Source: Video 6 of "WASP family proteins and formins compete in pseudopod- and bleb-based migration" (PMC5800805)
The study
The authors make Dictyostelium discoideum mutants lacking the Arp2/3 activators SCAR and WASP, singly or together, and later also the formin dDia2, and study actin, protrusions and migration. SCAR is switched off by withdrawing doxycycline, usually for 48 h; the wasp gene is disrupted.

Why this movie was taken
It belongs to tests of the actin cytoskeleton in scar/wasp double mutants. Cells are treated with latrunculin A, which sequesters actin monomers, and the drug is then removed. There are two rows of three panels: red, green and merge. Rows are probably control (top) and scar/wasp mutant (bottom), but no labels confirm this. Red is probably LifeAct-mRFP (F-actin); green may be GFP-ArpC4 (Arp2/3 complex), as in related figures, but this is unsure. Probably spinning disc confocal, for which the methods give one image every 2 s; the movie's own interval, drug dose, time of drug removal and scale are not given.

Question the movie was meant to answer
How do the actin cytoskeleton and cell shape respond to latrunculin A and its removal, where in the cell, and do the two rows differ?

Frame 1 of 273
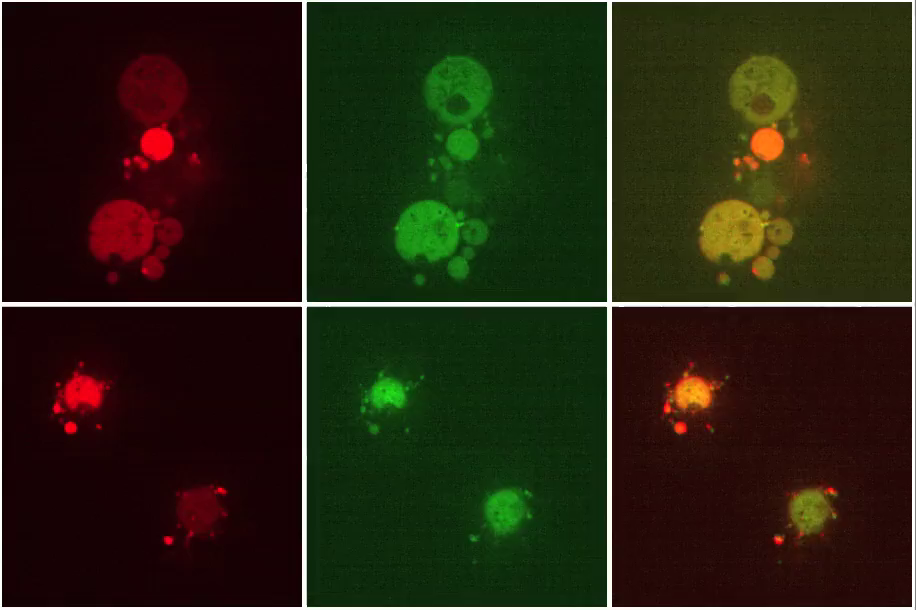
Dictyostelium amoebae normally keep their shape with a thin cortex of actin filaments under the membrane, pulled tight by myosin II, and they crawl by polymerising actin at the leading edge. SCAR and WASP activate the Arp2/3 complex, which nucleates branched filaments, while formins build unbranched ones. Latrunculin A sequesters monomers, so filaments that keep turning over are not replaced. Washing it out returns those monomers and tests where actin reassembles, and whether it can do so without SCAR and WASP.

The cells already look drug-treated. They are rounded, without pseudopods, and the probable LifeAct signal fills the cytoplasm almost evenly, with no continuous cortical rim, as expected when the reporter has few filaments to bind. The probable Arp2/3 signal is equally diffuse, so little of the complex seems to be held in a branched network. Round bodies sit around the cells in both rows, perhaps blebs, tether remnants or shed fragments; some are rich in LifeAct and may retain F-actin, though a uniformly bright sphere could simply hold more reporter. The presumed mutants look smaller and carry finer peripheral beads, but with no scale bar and only two cells that is not yet a genotype difference.

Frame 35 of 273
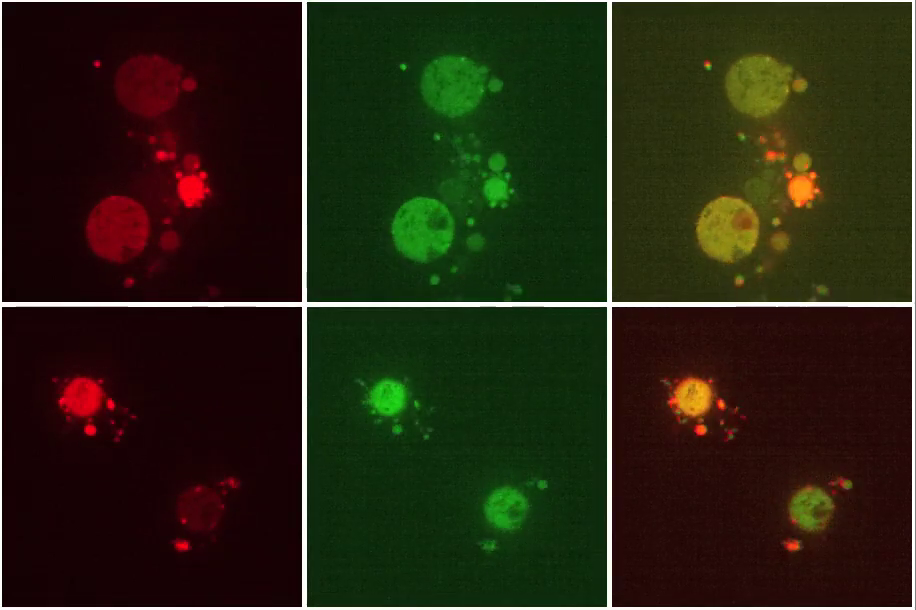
The cells stay in the rounded, depolymerised state, with no lasting cortical rim and no pseudopod in either row, so actin recovery has not visibly begun. Without an effective cortex, pressure and membrane tension probably keep them spherical.

Membrane traffic seems to continue. Round voids form at changing places and are gone a few frames later, most clearly in the brighter presumed mutant, where a large central void leaves only a ring of cytoplasm and then vanishes. This fits contractile vacuoles filling and discharging, though a void drifting out of the focal plane would look similar. The void now in the lower presumed control cell excludes the Arp2/3 signal more than LifeAct, so it may instead be the nucleus, which small LifeAct can enter.

That cell also shows brief Arp2/3 points at its edge, refining my first note: a little complex may still assemble locally, without spreading. The surrounding bodies keep changing position and number, suggesting that many are loosely tethered or detached.

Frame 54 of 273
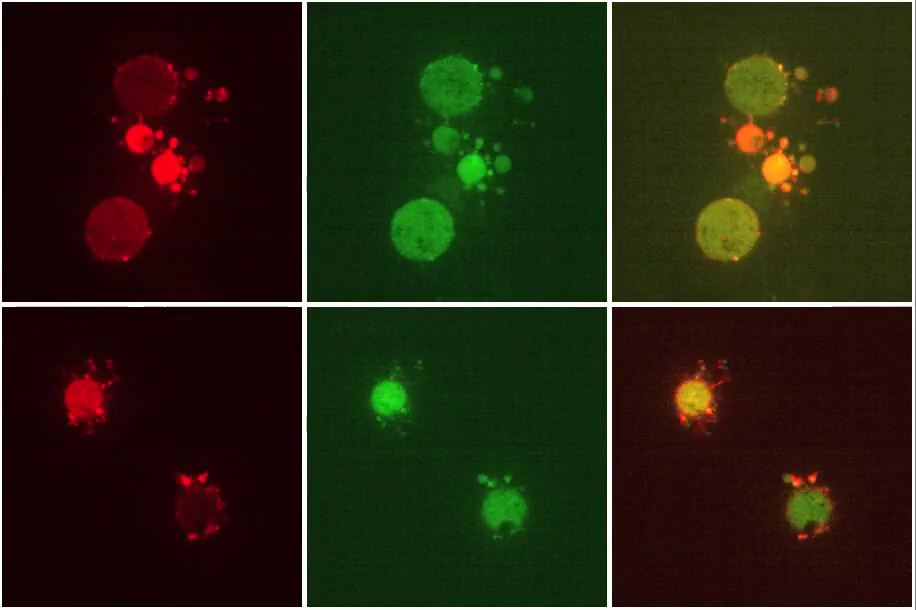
The presumed control cells are starting to assemble actin in small patches at the membrane. The lower cell has LifeAct points on its edge from about frame 41. The upper cell goes further: at 46-48 a LifeAct arc lines the side facing the loose bodies, with only faint Arp2/3 points, and by 54 it has become separate patches. Some of these coincide with Arp2/3 points, extending the brief spots I noted earlier and suggesting local branched nucleation; the weak Arp2/3 signal in the first arc could mean that unbranched filaments lead, but that is a guess. The patches have not joined into a cortex, and the cells stay round apart from a corner briefly drawn out of the lower one at 48, probably by a tether to a loose body. Free monomer may be returning, but without the washout time, residual assembly under the drug is also possible.

The presumed mutants show LifeAct-rich clumps and beaded threads around their edges, without clear matching Arp2/3 points on the cell edge. Attached fragments could explain these, so a genotype difference remains unproven.

In the lower control cell, a void at the edge excluded both reporters and then vanished, as a discharging contractile vacuole would; the one I suggested was the nucleus may be separate.

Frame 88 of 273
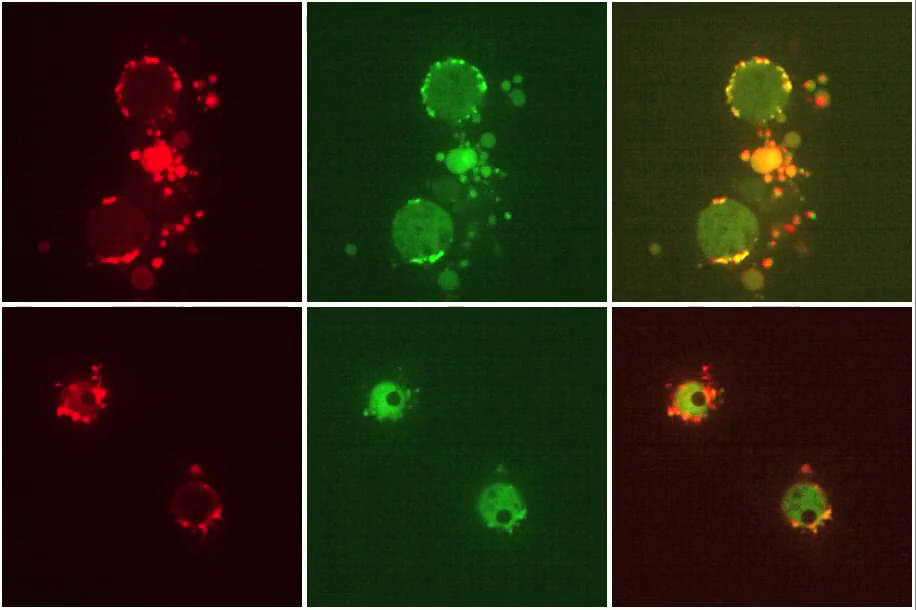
The presumed control cells now rebuild actin in earnest, in discrete membrane patches where LifeAct and the probable Arp2/3 signal coincide. This fits renewed branched nucleation as free monomer returns, and strengthens recovery over residual assembly as the reading. In the lower cell, points merge into an arc on one side by frame 65; patches then appear along other stretches of edge while the first side clears, so the network is dynamic. The upper cell, whose LifeAct arc came first, gains matching Arp2/3 patches later, around most of its circumference by about 80. Cytoplasmic LifeAct falls by roughly half. In the upper cell the whole-cell signal hardly changes, so its reporter has moved onto new filaments rather than bleached; in the lower cell the total also drops, and bleaching or focus may contribute. Both cells stay round, so the patches do not yet push out protrusions.

The presumed mutants form no comparable Arp2/3 arcs, which supports the row assignment. Their LifeAct-rich clumps persist, and the lower cell carries a few short Arp2/3 foci on them around 75 and 88, about 1.6 times its cytoplasmic signal. It also shows a thin, patchy LifeAct rim. That could be formin-built cortex, but this is a guess. Round voids still form in both mutants, consistent with vacuole activity.

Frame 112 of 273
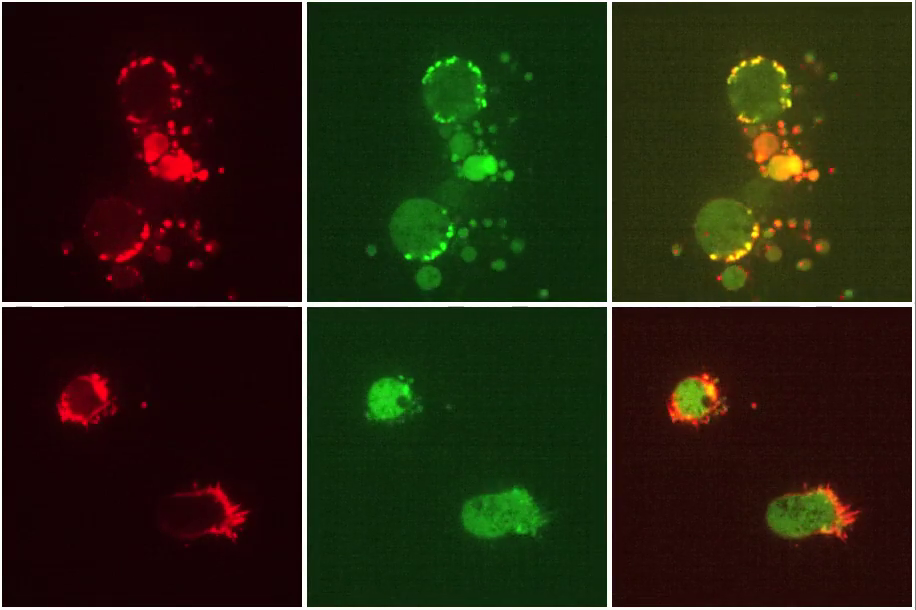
The presumed mutants now rebuild a LifeAct-rich cortex without the Arp2/3 patches seen in the controls, and one breaks its round symmetry. The lower mutant broadens by frame 100; LifeAct then concentrates at one pole as spikes, and by frame 112 the cell is elongated with a smooth, LifeAct-poor opposite end. Arp2/3 stays mostly cytoplasmic, only faintly filling the spiky pole, so formins are a plausible source of these filaments. Myosin contraction at the actin-rich pole could push cytoplasm into the weakly supported end, like a bleb; alternatively, the spikes are filopodia at a leading edge. Net movement will decide which end is front. The upper mutant gains a nearly continuous LifeAct rim but stays rounded, so my attached-fragment explanation cannot account for all its peripheral actin.

The presumed controls remain round. In the lower cell, matching LifeAct and Arp2/3 patches spread from one arc along the neighbouring edge while the isolated opposite patch disappears, so branched networks still turn over without forming protrusions.

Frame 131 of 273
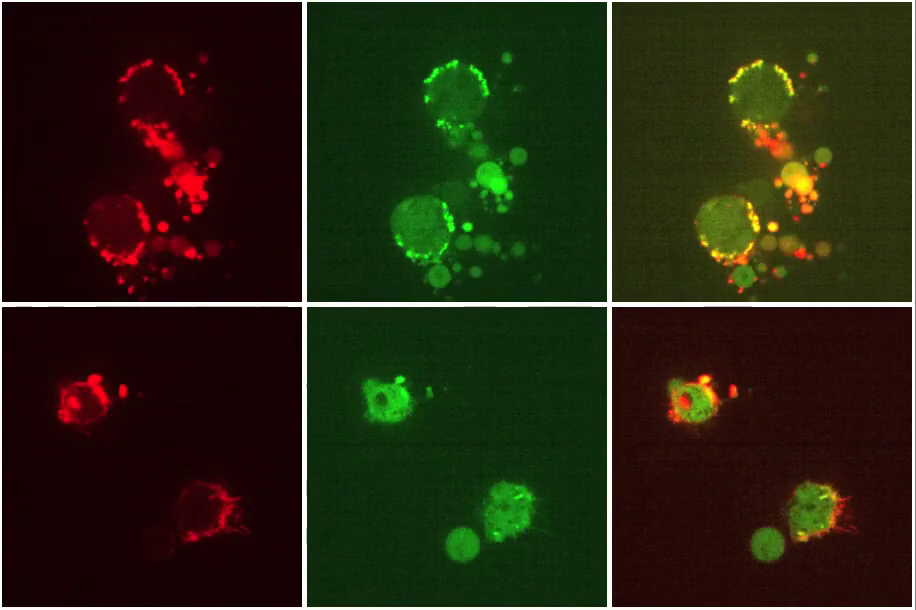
The lower presumed mutant withdraws its smooth end instead of crawling with it, which favours a bleb over a leading edge. By frame 118 the cell is compact and LifeAct outlines the formerly bare side, as when a cortex regrows under bleb membrane and myosin pulls it in. A large sphere then comes into view beside that same side between frames 128 and 131, with cytoplasm-like Arp2/3 signal but little LifeAct. It is probably cytoplasm squeezed out as a new bleb, its neck out of focus, though a detached fragment drifting into view is possible. The spikes persist opposite.

The short Arp2/3 foci in this mutant are now clearer on the spiky side, up to about 1.8 times the cytoplasmic signal, against about four times in the upper control's patches. The difference between the rows is therefore one of amount and extent; activator-independent recruitment or residual SCAR might explain the foci. The upper mutant bulges locally, and from about 125 a LifeAct-rich body lies over an Arp2/3-poor void, so that void is not simply a vacuole.

In the presumed controls, matching patches merge into longer arcs in the upper cell and spread around the lower, yet both remain round.

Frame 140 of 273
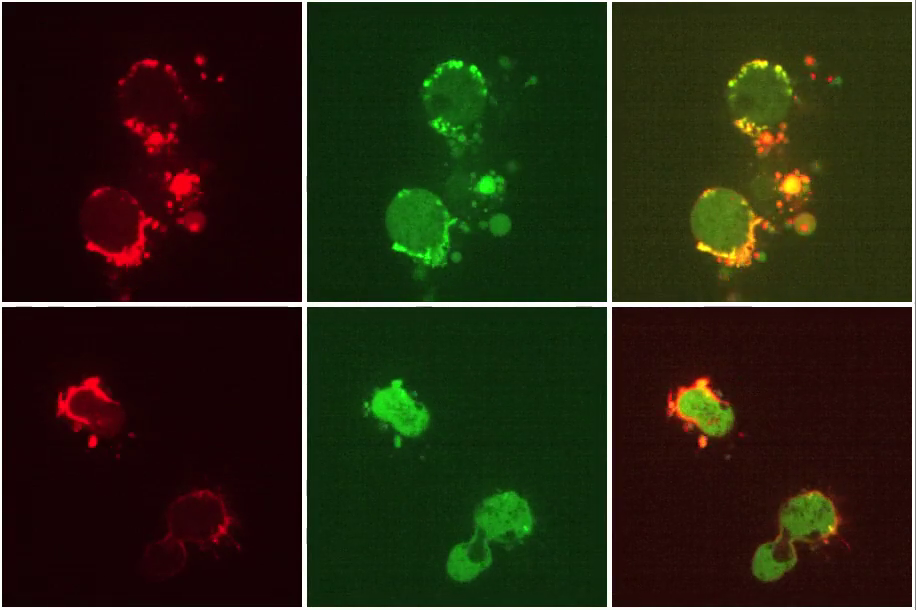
The presumed mutants now drive cytoplasm away from their actin-rich poles, while a presumed control starts to push out its edge with branched actin. In the lower mutant, the sphere proves to be joined to the cell. A neck appears from frame 134 and remains at 140, so a detached fragment is now unlikely and a large bleb more likely. LifeAct traces the neck walls around a space that excludes both reporters, perhaps a vacuole or medium between two strands. The upper mutant repeats the polarity its neighbour showed earlier: LifeAct gathers into a thick cap at one pole while the other end swells smoothly, LifeAct-poor but full of cytoplasmic Arp2/3 signal. Myosin contraction of the cap could supply the pressure, though myosin is not seen here.

In the lower control, matching LifeAct and Arp2/3 patches fuse into a dense band on one side. From about frame 137 its ends project beyond the round body, probably as a first ruffle or pseudopod. The upper control stays round, and its arcs break up into separate patches.

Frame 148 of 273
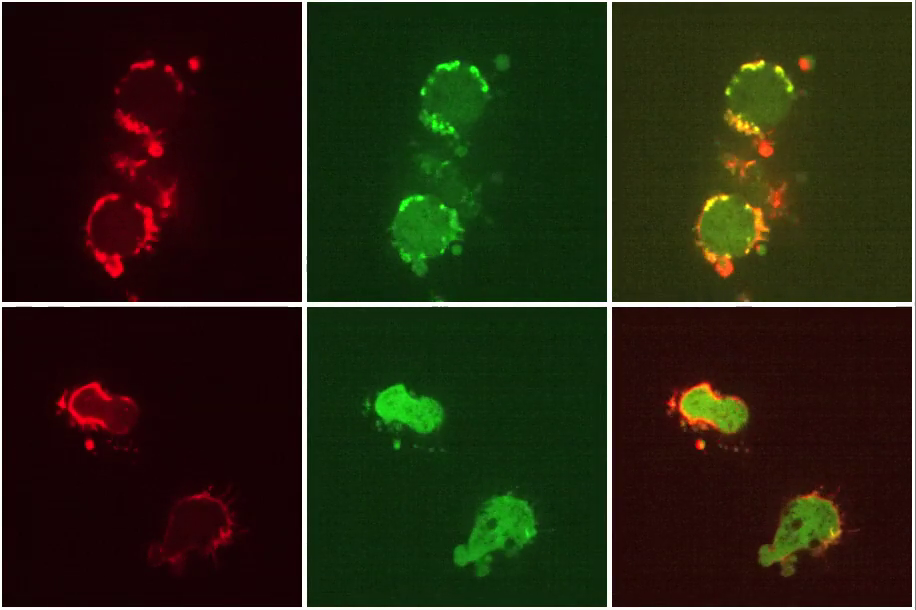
The lower presumed mutant takes its bleb back into the cell instead of shedding it, confirming that the sphere was connected. The space within the neck breaks into several voids by frame 143, the connection broadens, and the sphere becomes small lobes. By frame 148 the cell tapers to a knobbly tip, with LifeAct along the flanks and thin spikes on the broad end. A new cortex, pulled in by myosin, probably drives this; the small lobes may be secondary blebs.

The upper mutant completes one bleb cycle and starts another. LifeAct rims its swollen end at 143-144, as expected when cortex forms under bleb membrane; then a fresh LifeAct-poor dome pushes out beyond a waist at 145-147, and points of a new rim appear on it at 148.

In the lower control, the dense band breaks into patches while a new LifeAct and Arp2/3 arc forms across the cell, so the projection I called a first ruffle did not become a lasting pseudopod. An adjoining sphere gains a LifeAct rim and condenses, perhaps a bleb or fragment. The upper control stays round with short arcs.

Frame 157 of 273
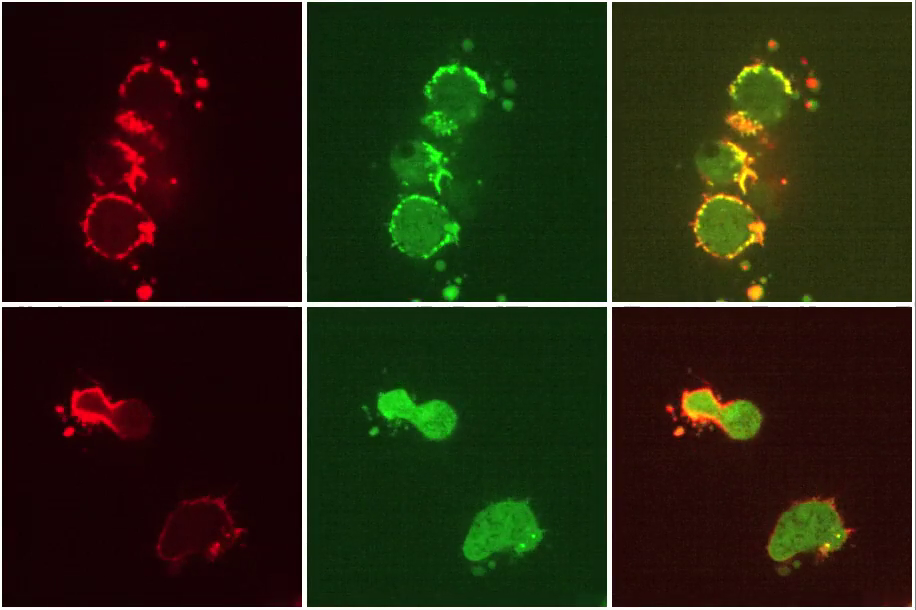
The upper presumed mutant goes through another bleb cycle. Its last swollen end, already rimmed with LifeAct at 148, is drawn down to a narrow taper by frame 153. A smooth, LifeAct-poor sphere then balloons from that tip within a few frames, while the LifeAct-rich body shrinks behind a sharply waisted neck. A contracting cortex squeezing cytoplasm through its weakest point would produce this, and Arp2/3 stays cytoplasmic in the bleb. The lower mutant absorbs its knobbly tip and becomes compact, with LifeAct around most of its edge. A large void opens and closes inside it, probably a contractile vacuole, and a few Arp2/3 foci overlap LifeAct at the spiky pole.

In the lower presumed control, LifeAct and Arp2/3 patches now bead almost the whole circumference. From about 152 they also build a folded cluster on one flank, which by 157 stands out from the otherwise round cell, probably as a small ruffle. A smaller body between the controls comes into view with its own cytoplasm, a void and a branching band of both markers. It may be a third cell or a large fragment, so not everything there is debris.

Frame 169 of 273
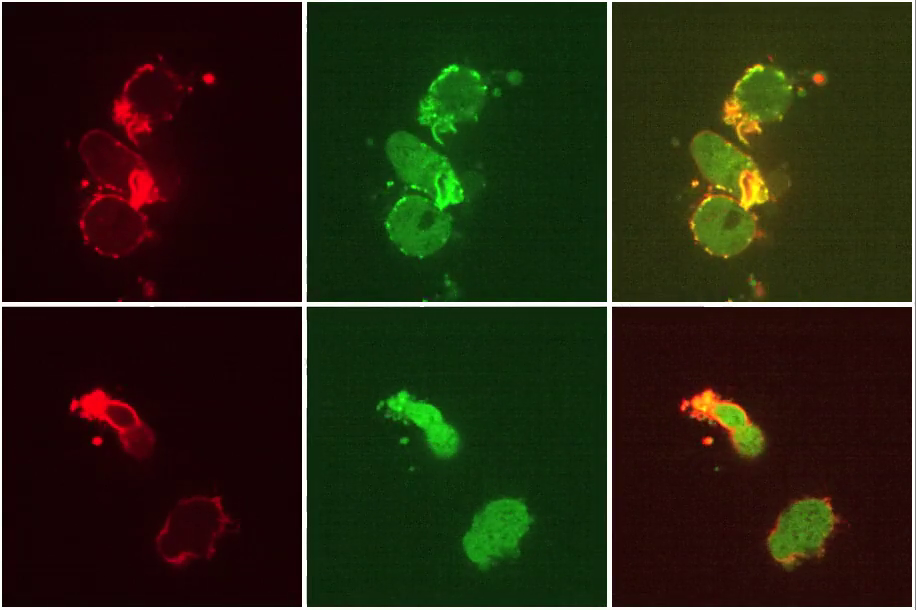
A presumed control now uses branched actin to build a polarised shape. The smaller body I noted between the other two proves to be a third cell: it enlarges and elongates by frame 169, with a thin LifeAct rim over its smooth end and a folded band of LifeAct and Arp2/3 at the opposite pole. That band is probably a ruffle or macropinocytic cup, although settling into the focal plane may explain some of the growth. Frilly folds also lengthen beside the upper control. The lower control's flank cluster draws the cell to a point at 162-168, then dwindles, and it is nearly round by 169.

The upper presumed mutant instead blebs again. LifeAct spreads along its previous bleb by 165, then a new LifeAct-poor sphere swells from the tip by 169. LifeAct still crosses the sphere's base; in Dictyostelium moving under agarose, detaching membrane likewise leaves an F-actin scar of old cortex (PMC7007555).

The lower mutant extends a long LifeAct spike, probably a formin-supported filopodium. Beside it, Arp2/3 and LifeAct line a small pocket in the edge from 160 to 166, perhaps an endocytic cup; it is gone by 168 without becoming a ruffle. So branched actin can still assemble here briefly.

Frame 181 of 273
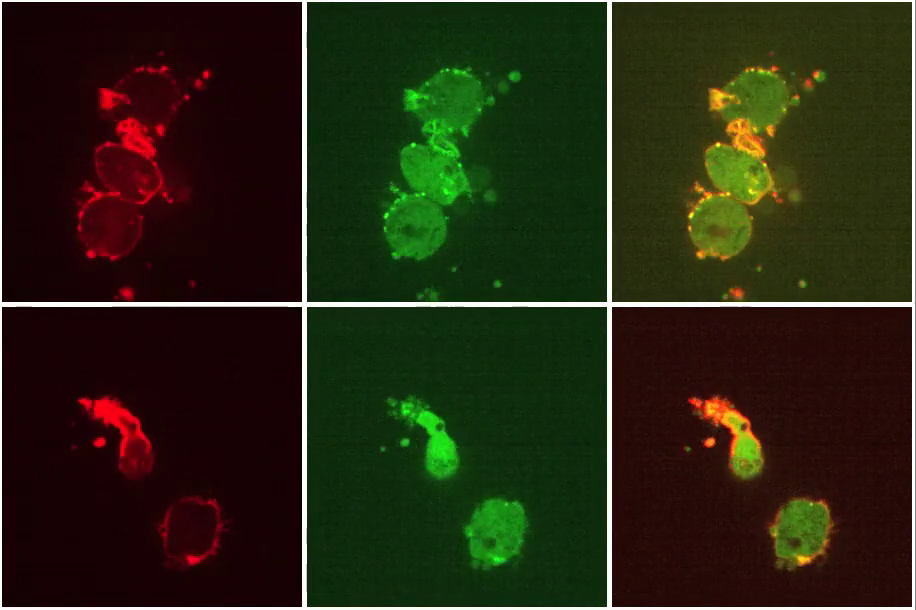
The presumed controls move their branched actin between sites. The third cell dismantles the folded band at its pole between frames 177 and 181, leaving a smoother LifeAct rim with scattered Arp2/3 points, so that ruffle or cup was transient. Meanwhile the folds between it and the upper control curl into closed loops, and a flared, cup-like projection stands out from the upper cell's flank, both carrying LifeAct and Arp2/3. These resemble macropinocytic ruffles, though no engulfment is seen. The lower control stays round.

The upper presumed mutant shifts cytoplasm into its bleb. The bleb blurs away at frames 173–177 and returns larger by 181, so it probably swung out of the focal plane rather than retracting. The LifeAct-rich body is now a narrow neck, with most Arp2/3 signal beyond it, as if a contracting cortex were emptying the cell forward. The rear advances only about a quarter of a cell diameter in this interval, but most of a diameter since 131, so the bleb cycles may be starting to carry the cell. The lower mutant rounds up, keeping fine spikes and one LifeAct patch that overlaps weak Arp2/3 signal beside small blebs.

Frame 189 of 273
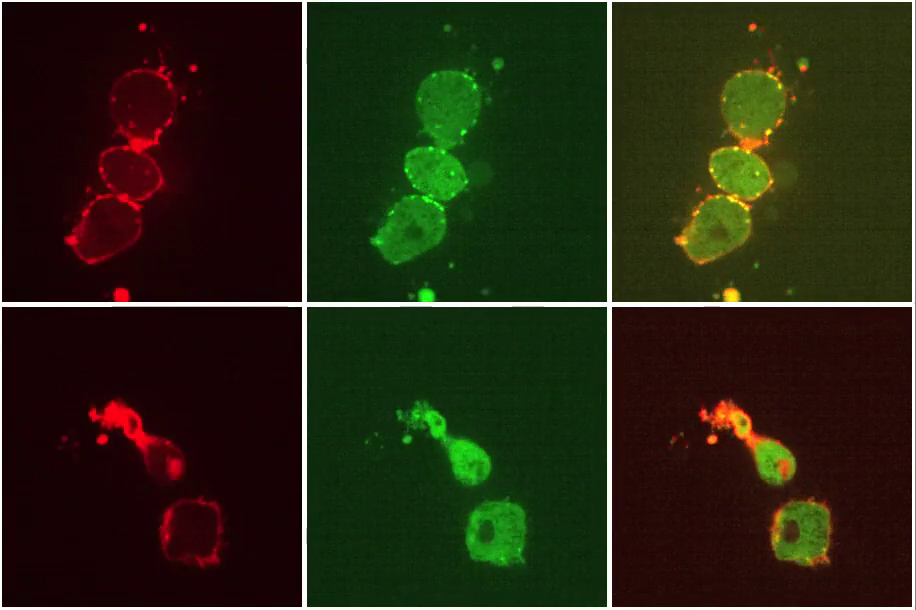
The lower presumed control now lengthens. From about frame 184 it extends away from the third cell, and by 189 its free end is angular, with a small LifeAct-rich projection that carries weaker Arp2/3 signal. This suggests that cortical actin can now sustain a polarised shape, though crawling is not yet shown. Matching LifeAct and Arp2/3 patches line its contact with the third cell, while the upper control loses its flared cup and becomes smoother, so that projection was also transient.

The upper presumed mutant keeps moving its contents forward. Most of its cytoplasm lies in the bleb, which again swings out of focus, and the neck narrows behind it while the actin-rich rear creeps after it. By 188 the bleb holds a LifeAct-bright, Arp2/3-poor body, probably the nucleus squeezed through the neck, since small LifeAct could enter a nucleus more easily than Arp2/3; a clump of detached cortical actin is possible. In the lower mutant, a void enlarges as a filling contractile vacuole would, and spiky corners give the cell a squared outline.

